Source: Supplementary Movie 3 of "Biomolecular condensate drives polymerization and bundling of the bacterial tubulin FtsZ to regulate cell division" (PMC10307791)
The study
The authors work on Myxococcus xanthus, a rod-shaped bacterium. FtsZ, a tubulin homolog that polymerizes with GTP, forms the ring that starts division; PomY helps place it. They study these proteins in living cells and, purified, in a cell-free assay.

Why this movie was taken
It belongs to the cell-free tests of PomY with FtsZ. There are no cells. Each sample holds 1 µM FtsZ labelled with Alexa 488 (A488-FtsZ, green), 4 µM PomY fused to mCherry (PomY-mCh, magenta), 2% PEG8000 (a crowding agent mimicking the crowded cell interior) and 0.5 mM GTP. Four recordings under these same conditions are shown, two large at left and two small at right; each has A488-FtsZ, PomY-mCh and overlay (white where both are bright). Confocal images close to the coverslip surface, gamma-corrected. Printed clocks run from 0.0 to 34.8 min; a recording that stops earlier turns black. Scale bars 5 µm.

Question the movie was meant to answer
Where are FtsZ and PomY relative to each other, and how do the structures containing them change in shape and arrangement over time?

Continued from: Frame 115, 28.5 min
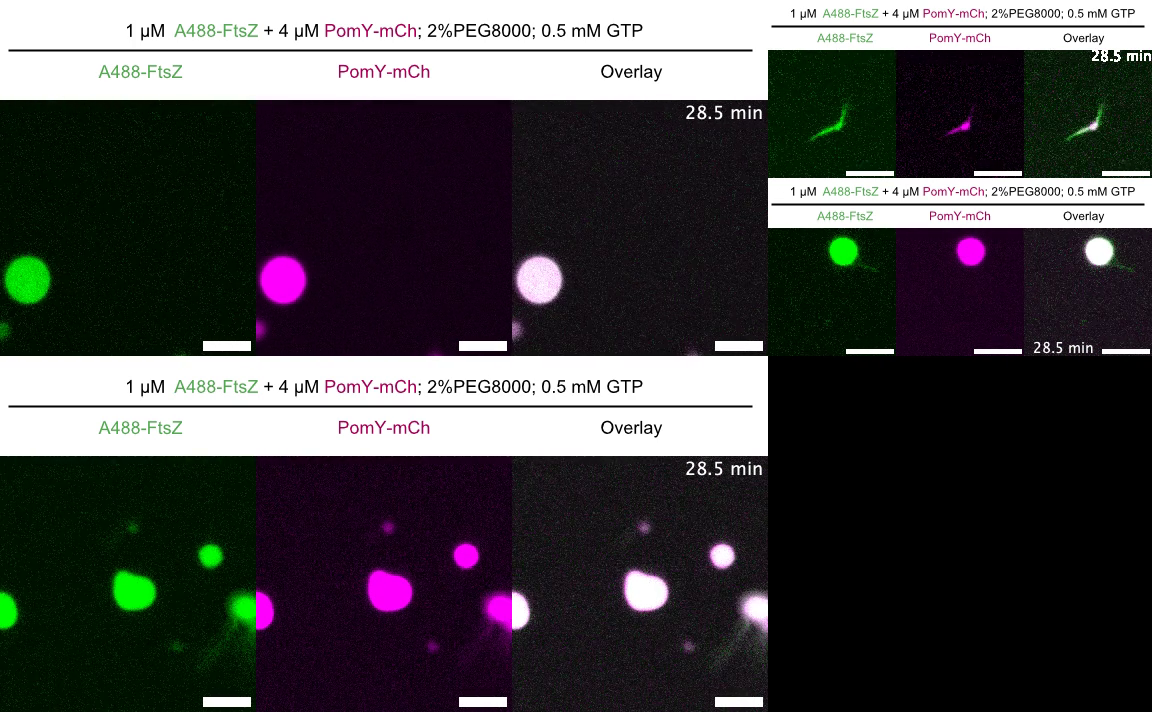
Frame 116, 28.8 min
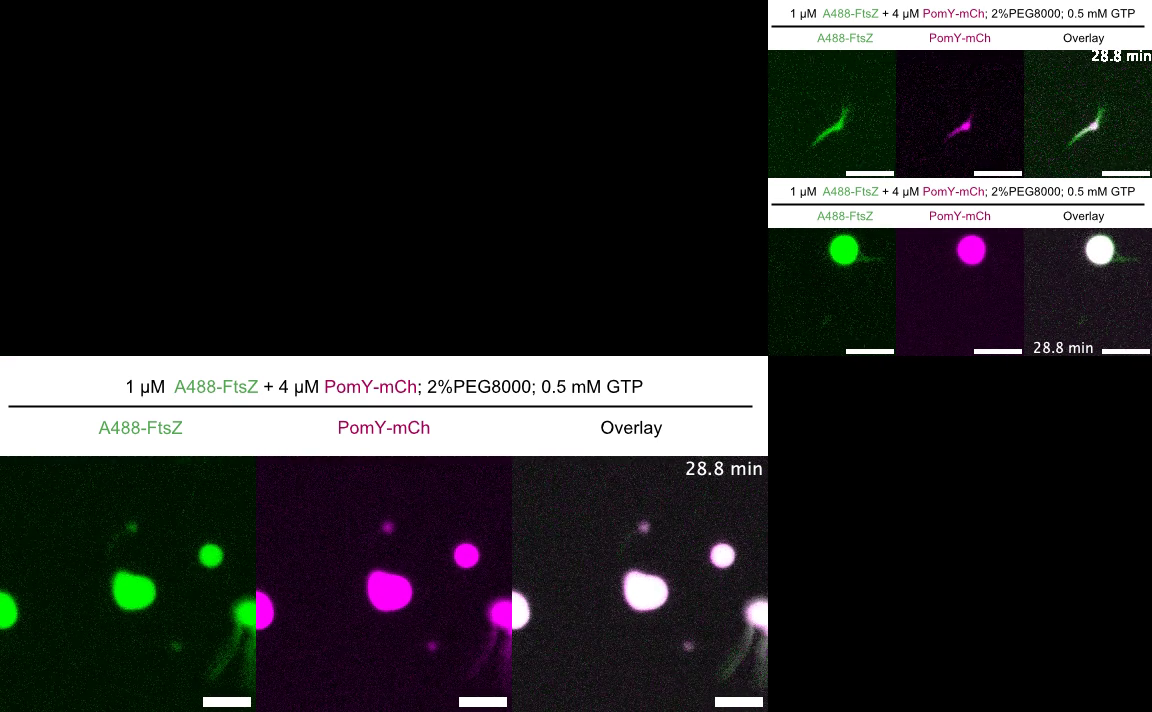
The FtsZ bundles stay attached to their PomY condensates and mainly reorient over these 15 seconds. In the lower large recording, the hazy fan on the condensate at the right sharpens into a few distinct bundles about 5 µm long, now swung closer together. PomY is visible along them, more weakly than FtsZ. The condensate sharpens too, so the fan probably moved further into focus; growth or new cross-linking need not be involved.

In the lower small recording, the single FtsZ strand pivots about its base on the round condensate, still without clear PomY. Its persistence argues against rapid disassembly, though slow loss as GTP runs down remains possible. The V-shaped bundle above straightens slightly around its PomY-rich joint, again like a flexible hinge.

The lopsided condensate has not relaxed. The upper large recording has simply ended; its last image showed a round condensate nearly 5 µm across, still rich in both proteins.

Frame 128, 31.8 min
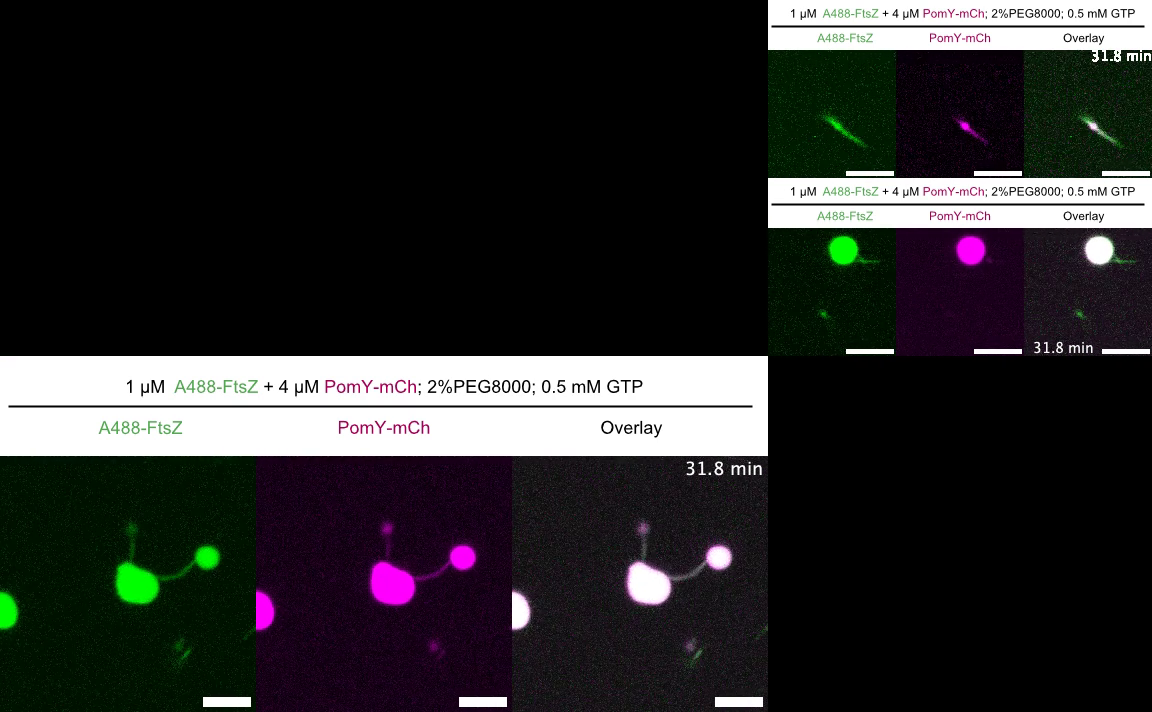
FtsZ bundles reconnect condensates into a network and begin to pull on them. In the lower large recording, a diffuse FtsZ-PomY bundle swings from the round condensate toward the lopsided one at 30.2 to 30.8 min. By 31.0 min it is a sharp bridge whose far end reaches past the lopsided body; that free end is gone by 31.5 min, perhaps taken up, while the bridge remains, curved, at 31.8 min. Its abrupt appearance suggests movement into focus and capture rather than growth from scratch. The gap, steady near 5.4 µm before contact, then narrows to about 4.3 µm, with both bodies shifting inward by roughly half a micrometre, so slow reeling may already have started.

As the bridge forms, the lopsided body changes outline, so it is not rigid. Bundle tension, rotation or filament rearrangement inside could explain this. The small condensate above it again shows an FtsZ thread, now reaching that body, which edges toward it; the thread's return supports focus loss over disassembly for the earlier fading.

The fan-bearing condensate gathers its bundles into one PomY-coated strand at 29.2 min, then leaves the field. The V-shaped bundle swings about its PomY spot and straightens, as a flexible joint would allow. Nearby FtsZ threads carry only faint PomY.

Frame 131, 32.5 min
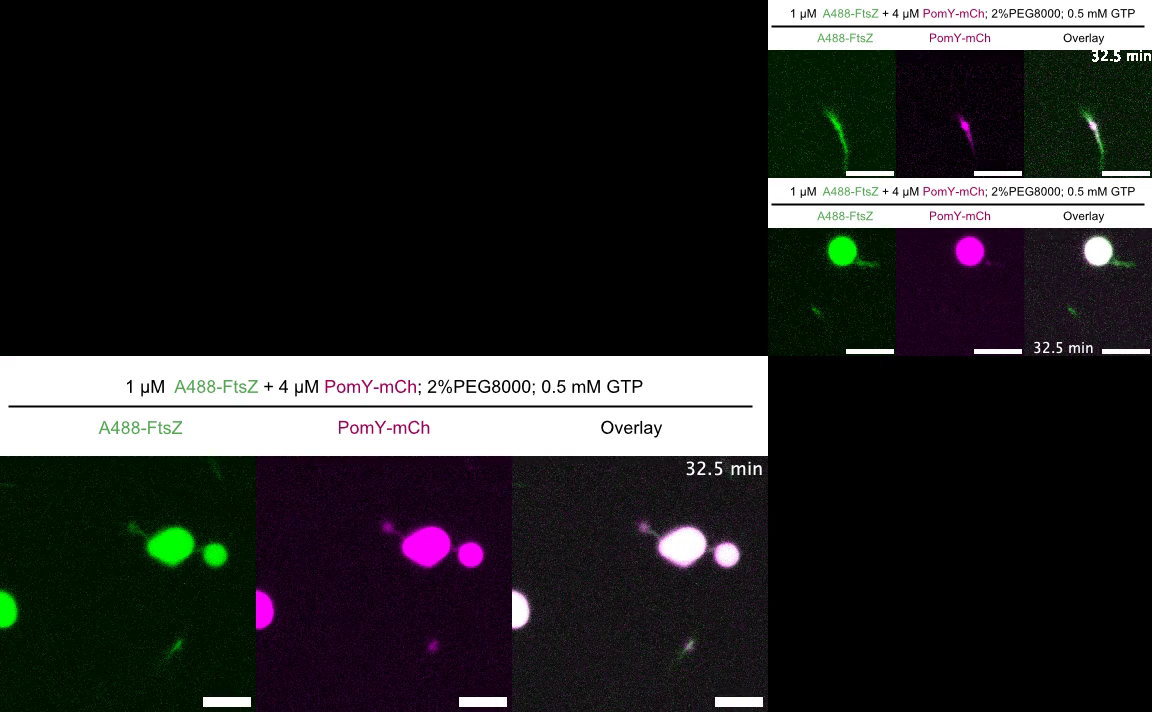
The bridged PomY condensates are being drawn together much faster than before. The gap between the lopsided body and the round condensate shrinks from about 4 to 1 µm in 0.7 min as the FtsZ-PomY bundle shortens. The larger body moves about 5 µm, and also nears the small anchored condensate along its second thread. The round condensate, pulled slightly inward earlier, springs back by about 0.8 µm. The small condensate and the one at the left edge barely move, which argues against bulk flow. PomY liquid wetting the bundle probably reels it in by capillary force, though FtsZ filaments sliding or shortening could contribute.

The body blurs briefly at 32.0 min, perhaps lifting off the glass, then its outline loses its notch by 32.2 min. Release from adhesion could explain the jump in mobility. It does not become rounder overall: it stays about 5 by 4 µm, and by 32.5 min it is drawn out toward the bundles at both sides, as tension or wetting along them would produce. The pair has not fused.

Below, an FtsZ thread now overlaps a small PomY spot, suggesting capture. In the upper small recording, the long FtsZ arm bends, so bundles flex beyond the PomY-rich joint.

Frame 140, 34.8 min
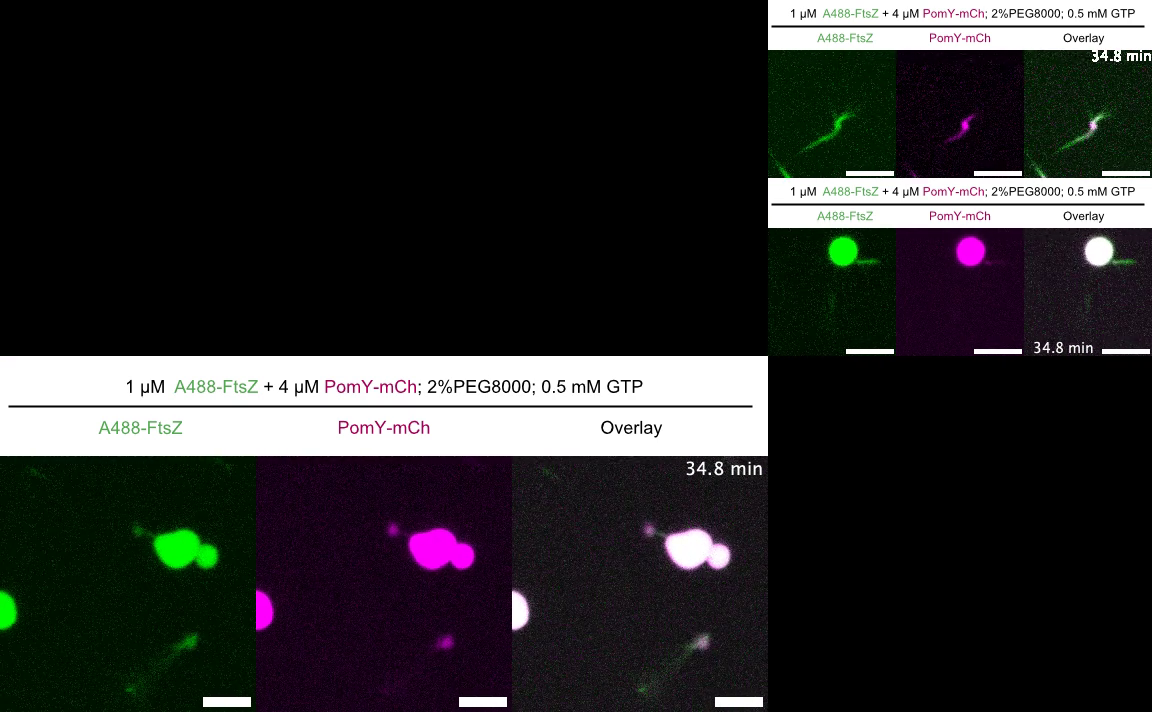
The bridged PomY condensates reach contact and begin to fuse. They come together by about 33.0 to 33.5 min and sit with a narrow junction until 34.0 min, then a broad neck opens by 34.5 min. By 34.8 min both lobes are still distinct, so coalescence has started but not finished. The delay may reflect drainage of the thin solution layer between them, or FtsZ filaments resisting the merger; the larger body stays angular, as internal filaments could explain. The small anchored condensate shifts slightly toward the pair on its FtsZ-PomY tether, while the condensate at the left edge stays put, which hints at tension in the tether.

Below, a PomY spot now caps an FtsZ bundle about 8 µm long, which probably swung into focus. In the upper small recording, the FtsZ arms bend into an S around the PomY-rich joint, with PomY reaching along both. The strand on the round condensate persists, so bundles survive to the end without clear general disassembly.

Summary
PomY and FtsZ share rounded condensates from 0.0 min, while the surrounding solution stays dim. PomY probably concentrates FtsZ there, favouring GTP-dependent polymerization. By 4.5 to 7.8 min FtsZ filaments, probably bundled, extend beyond small condensates as spindles and tails, with PomY mostly at their centre or base. Some lengthen gradually on a fixed PomY spot, from about 2.4 to 7 µm between 13.5 and 21.0 min in the upper small recording. Others are captured ready-made (9.0 and 16.2 min). PomY later reaches along many of them, as expected if it binds, wets and perhaps cross-links filaments.

The condensates meanwhile behave as liquids: they touch, merge and often round up within 0.25 to 2 min (3.8, 5.5, 13.2, 18.8 and 25.5 min), although one body stays lopsided from 11.5 min to the end. Bundles join condensates, which then approach and fuse (15.2 to 18.8 and 22.2 to 25.5 min) or begin to (31.0 to 34.8 min). Bundles persist at 34.8 min without clear general disassembly. Many sudden appearances and losses reflect movement through the thin focal plane, so total polymer cannot be followed.

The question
The movie answers this clearly for location and partly for mechanism. FtsZ and PomY overlap throughout the condensates (0.0 min onward). Outside them, FtsZ forms bundles mostly anchored at condensates, while PomY is brightest at the base or joint and weaker or patchy along the arms (21.0, 28.8 and 34.8 min). Spots become spindles, tails and branched, bending bundles (4.5 to 20.2 min), while condensates merge and become bridged (14.5 to 18.2, 22.2 to 25.5, 31.0 to 34.8 min). Whether PomY nucleates or bundles FtsZ is unproven here: both growth and capture occur or are plausible, focus shifts confuse them, and no sample lacking PomY, GTP or PEG is shown.

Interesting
First, bundles may reel condensates together. One pair keeps a gap of about 6.4 µm until a bundle joins it at 22.2 min, then closes it at 4 to 5 µm per minute. Another goes from 5.4 to 4.3 µm after bridging and from about 4 to 1 µm between 31.8 and 32.5 min, while nearby condensates stay put. PomY wetting the bundle could supply capillary force, a force shown to bundle microtubules in other condensates (PMC13308056); in cells, similar forces might gather filaments. Confidence is fairly high for tension, low for its source. Cut bridges with a laser, or compare GTP with a slowly hydrolysed analogue.

Second, the lopsided condensate resists rounding for over 20 min while another near 5 µm relaxes within about 1.5 min. In the study's companion recording of PomY alone, a fused body of about 4.5 µm is round within about 20 seconds, though with 4% PEG. FtsZ filaments inside may therefore slow or arrest relaxation; glass adhesion may add to it. After blurring and moving at 32.0 min the body loses its notch but stays elongated, so release from glass alone does not explain its shape. Confidence is low to moderate. Test with passivated glass, three-dimensional imaging, photobleaching recovery, and condensates without GTP.

Third, the upper small recording's PomY spot acts as a flexible joint between FtsZ arms (21.5 to 34.8 min, and still as this recording runs on alone past 45 min). PomY might hold filaments without fixing their angle, perhaps helping them align into a ring. Confidence is moderate for flexibility, low for function. Electron tomography and PomY mutants defective in FtsZ binding would test it.

